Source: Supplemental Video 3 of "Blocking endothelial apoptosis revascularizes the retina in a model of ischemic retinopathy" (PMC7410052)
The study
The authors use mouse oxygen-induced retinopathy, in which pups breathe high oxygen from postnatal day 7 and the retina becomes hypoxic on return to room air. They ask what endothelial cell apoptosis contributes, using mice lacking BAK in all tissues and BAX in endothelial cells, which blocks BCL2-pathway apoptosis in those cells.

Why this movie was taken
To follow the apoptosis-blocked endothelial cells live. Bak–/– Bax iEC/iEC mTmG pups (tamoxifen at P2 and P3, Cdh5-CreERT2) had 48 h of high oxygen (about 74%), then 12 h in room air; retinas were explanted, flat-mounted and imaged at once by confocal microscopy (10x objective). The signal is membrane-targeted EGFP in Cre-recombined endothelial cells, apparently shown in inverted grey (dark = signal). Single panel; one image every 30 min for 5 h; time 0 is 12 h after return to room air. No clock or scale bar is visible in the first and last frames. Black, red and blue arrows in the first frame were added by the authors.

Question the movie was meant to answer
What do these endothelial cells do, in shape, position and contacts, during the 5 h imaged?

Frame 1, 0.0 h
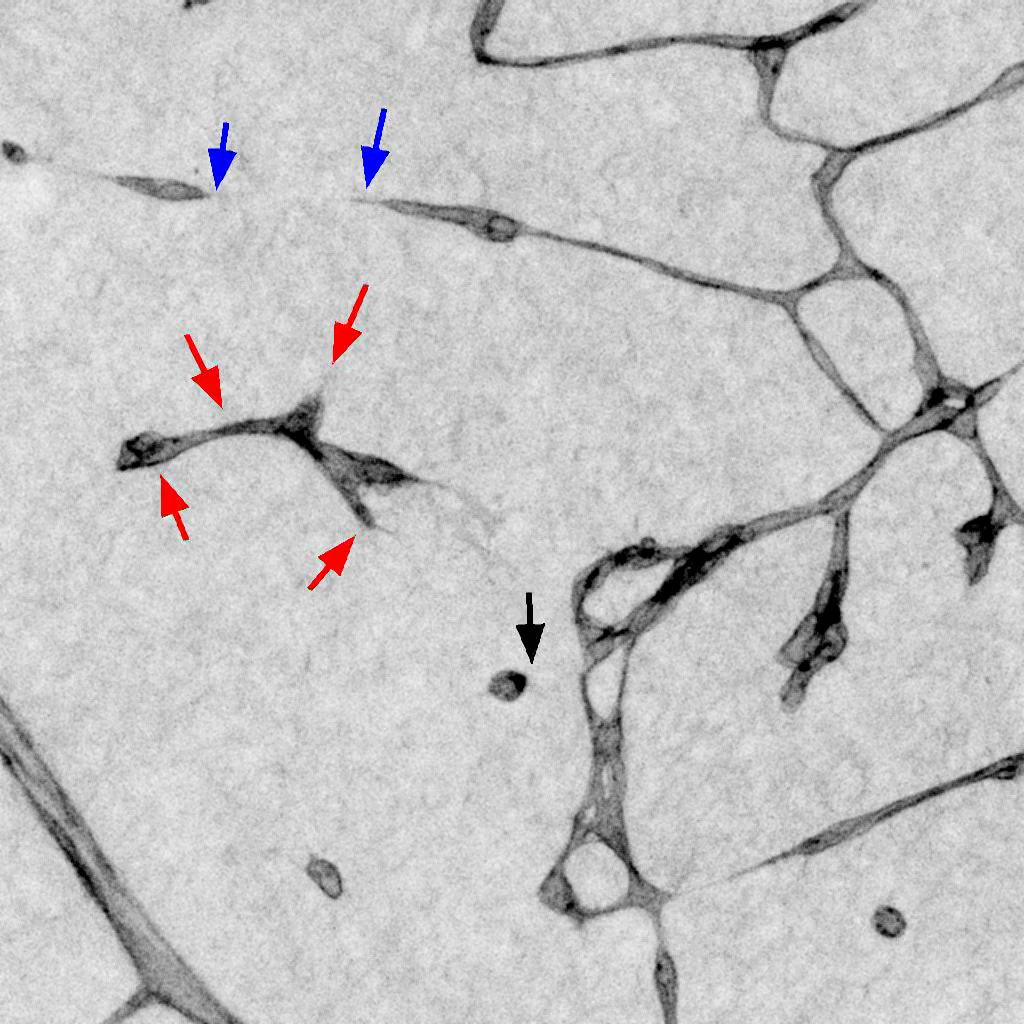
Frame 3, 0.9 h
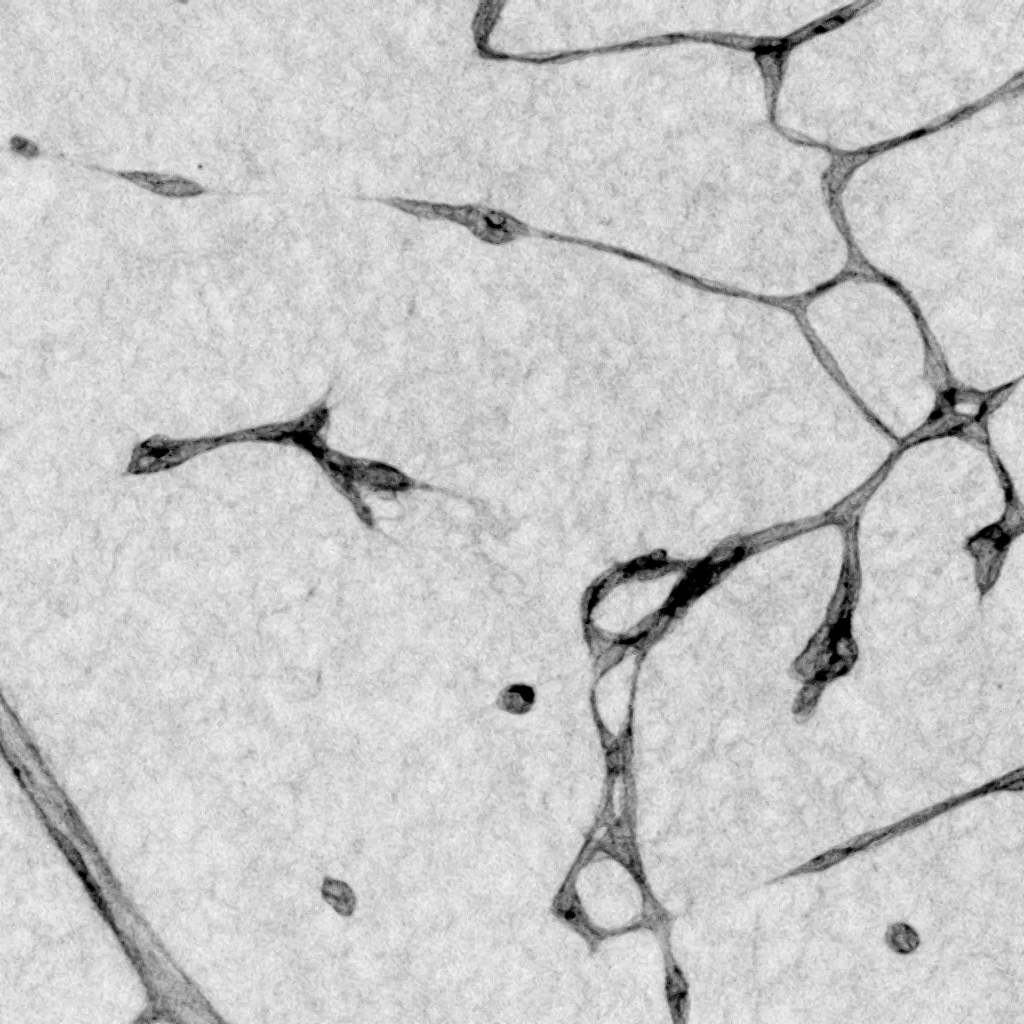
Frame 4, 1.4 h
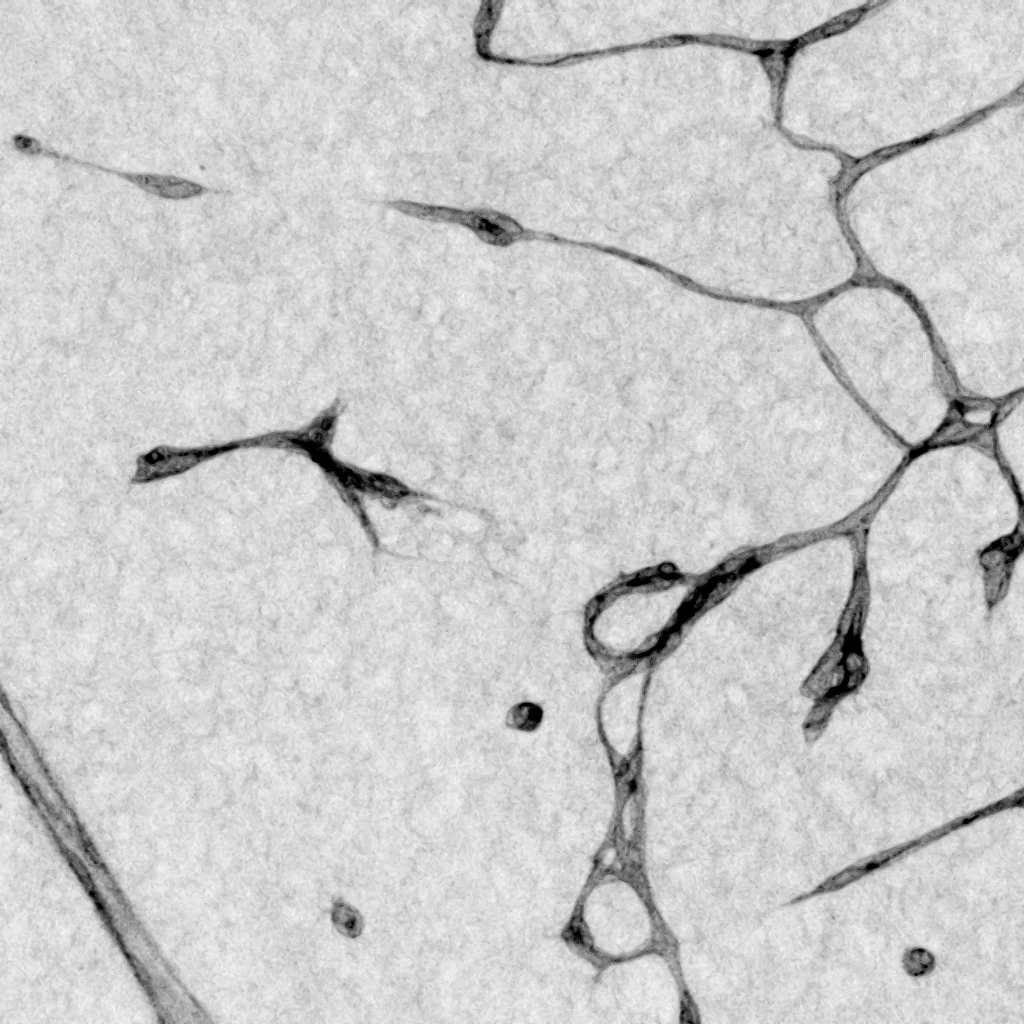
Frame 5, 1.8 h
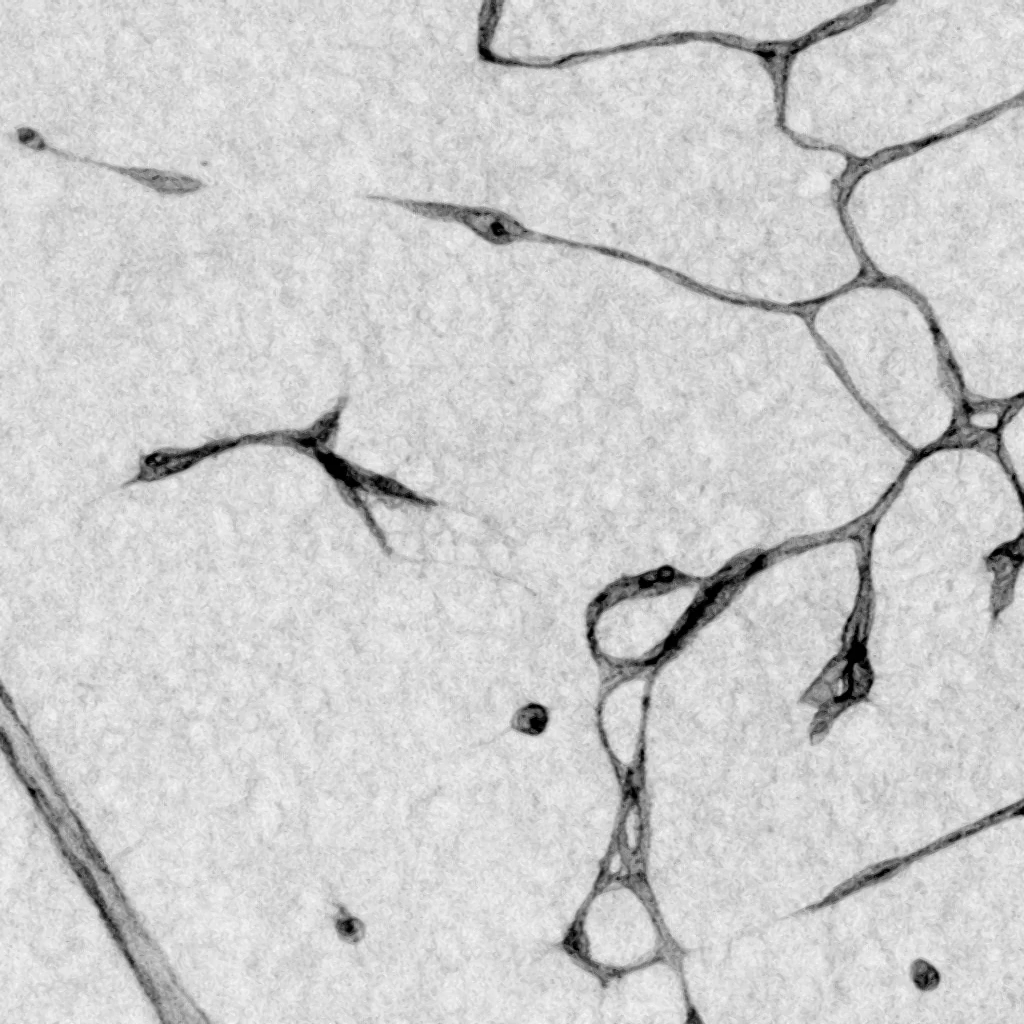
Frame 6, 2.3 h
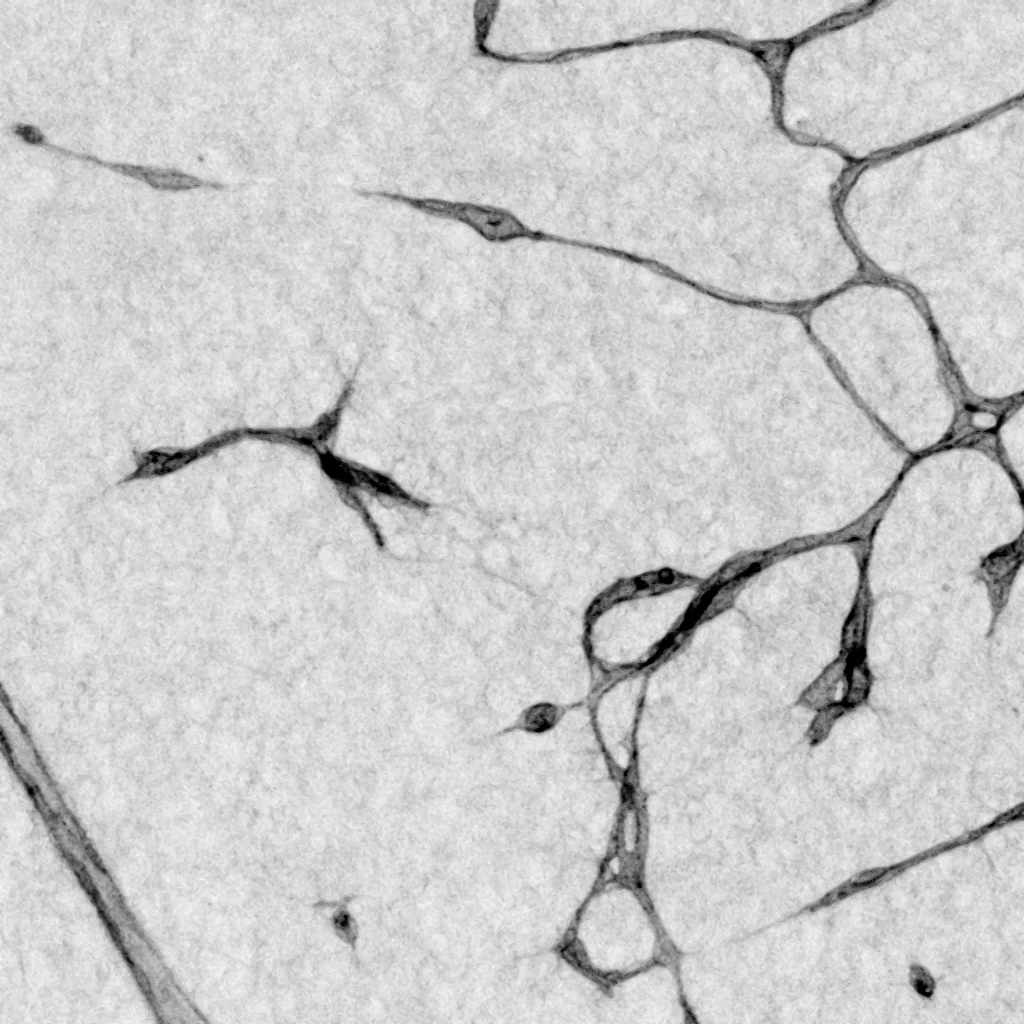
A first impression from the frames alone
Two kinds of free end coexist: smooth axial tips that extend only along their own line, and bristling tips that probe in many directions. Seen: the two facing spindles and the tapered branch stay almost free of side spikes for the whole movie. They lengthen only along their axis, each pointing at a collinear partner. Over the same hours the blind cluster, its neighbour, the island and the loop walls grow spikes in many directions. Inference: the smooth ends may be confined in a residual basement-membrane sleeve or on a glial track, so reconnection is a one-dimensional re-entry. The bristling ends would be searching open matrix. Alternatives are thinner cells whose spikes fall below 10x resolution, mural cover, or a different depth. The notes describe each end separately but do not draw this distinction.

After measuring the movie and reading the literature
Vessel ends regrow straight or bristling, without sharp classes
In oxygen-damaged mouse retina two surviving vessel ends creep straight toward each other with almost no side spikes while some nearby ends throw out spikes in several directions, a contrast the authors marked themselves, and across 20 ends in three movies it looks like a range rather than two types.

When retinal capillaries regress in high oxygen, apoptosis-blocked endothelial cells survive as fragments and reconnect in room air. The first reader proposed two kinds of free end: smooth ends that grow only along their own line, and bristling ends that probe widely.

What fails comes first. The sharp split does not hold: of 20 ends scored in three movies, 8 never exceed one detected end near the tip, 8 reach two and 4 reach three or four, and the supposedly bristling cluster tip scores one throughout. The tapered branch does not clearly lengthen; its gap is 94 px at the start and 93 px at the end. Sleeves, glia and mural cells cannot be tested in this single channel.

What remains is narrower. Over 11 distinct frames each facing spindle shows 0-1 detected ends, while the island goes from 4 to a peak of 15 and back to 9. After early non-rigid drift the facing gap falls from 181 px at 2.3 h to 71 px at 5 h. The left spindle keeps to its axis in 11 of 11 frames; the right in 9 of 11, including one real kink. Both other movies contain straight and spiky ends, with intermediates.

Two rivals stay alive. Thin connected strands are about as spike-poor as the spindles (0.09-0.28 ends per 100 px), so smoothness may follow shape, though widths near the tips overlap. The left spindle is at times dim enough that more than half of spikes would be missed, though the right spindle and tapered branch are not dim by the end.

The best explanation for this one facing pair is a pre-existing track, probably an empty collagen IV sleeve (about 40% for the sleeve, 50% for any track). The paper shows such sleeves linking fragments in fixed tissue, but not at these ends. A residual cell thread is an alternative for the tapered branch only: it appears in 4 of 11 frames, uncorrected, while the facing gap shows one in 1 of 11, at the very end.

The authors already make this distinction in this movie: red arrows mark filopodial 'de novo pathfinding' and blue arrows mark cells on 'predetermined paths', with basement-membrane scaffolds in the Discussion. All seven figures were opened, with Supplementary Fig 3. Cornea work contrasts sleeve reuse with new sprouting and finds no reuse after long regression. What is left as new is a small count and a hint of a continuum, so the score is low.

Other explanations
(1) Shape rather than guidance: thin, stretched strands simply make few spikes. For: connected thin strands with no free end are equally spike-poor (0.09-0.28 ends per 100 px); whole smooth objects are mostly narrower (10-19 px against 15-28 px). Against: width near the tip overlaps (smooth 6-14 px, bristling 8-16 px). About 30%.
(2) Detection: dim, thin or out-of-focus spikes missed at 10x. For: left-spindle contrast at 2.7 h is in the range where over half of ends are lost. Against: the right spindle and tapered branch nearly match the cluster by 5 h (9.8, 9.8, 9.6) and stay smooth. About 15%.
(3) Mural cover or glial track: untestable from one endothelial channel; the glial track falls within the 50% above.
(4) Drift or settling: excluded for the facing pair after 2.3 h (gap 181 to 71 px with small residual drift); not excluded for the tapered branch.

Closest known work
PMC7410052 (opened; the source): nearest. Same movie, same two behaviours, same sleeve explanation. Left over as new: only spike counts, the census showing a continuum, and a faint thread in one gap. PMC6863948 (opened at matched passages): cornea after long angiogenesis inhibition; contrasts sleeve reuse with new sprouting, finds no reuse after 30 days but sleeves partly occupied by cells after 7 days. It cites Mancuso and colleagues for sleeve reuse in tumours (not opened). Different tissue, age and outcome.

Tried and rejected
Two discrete kinds of end: rejected by the 20-end census (8 stay at 0-1, 8 reach 2, 4 reach 3-4). Thread along the whole facing gap: removed by testing only the middle third, so it came from the tapering tips. My earlier argument that thin network strands grow spikes and so contradict the shape rival: by count they hardly do (1 to 2-3 ends), so it now favours that rival. My earlier statement that dimming to 0.73 settles brightness: the left spindle falls to 0.58 of the island at 2.7 h, where most ends would be lost. Rigid registration did not remove early deformation. False ends in the noisy dimming test led to matched-end recall. Whole-field counts in Videos 1 and 2 are contaminated by clock, large vessels and borders and were not used.

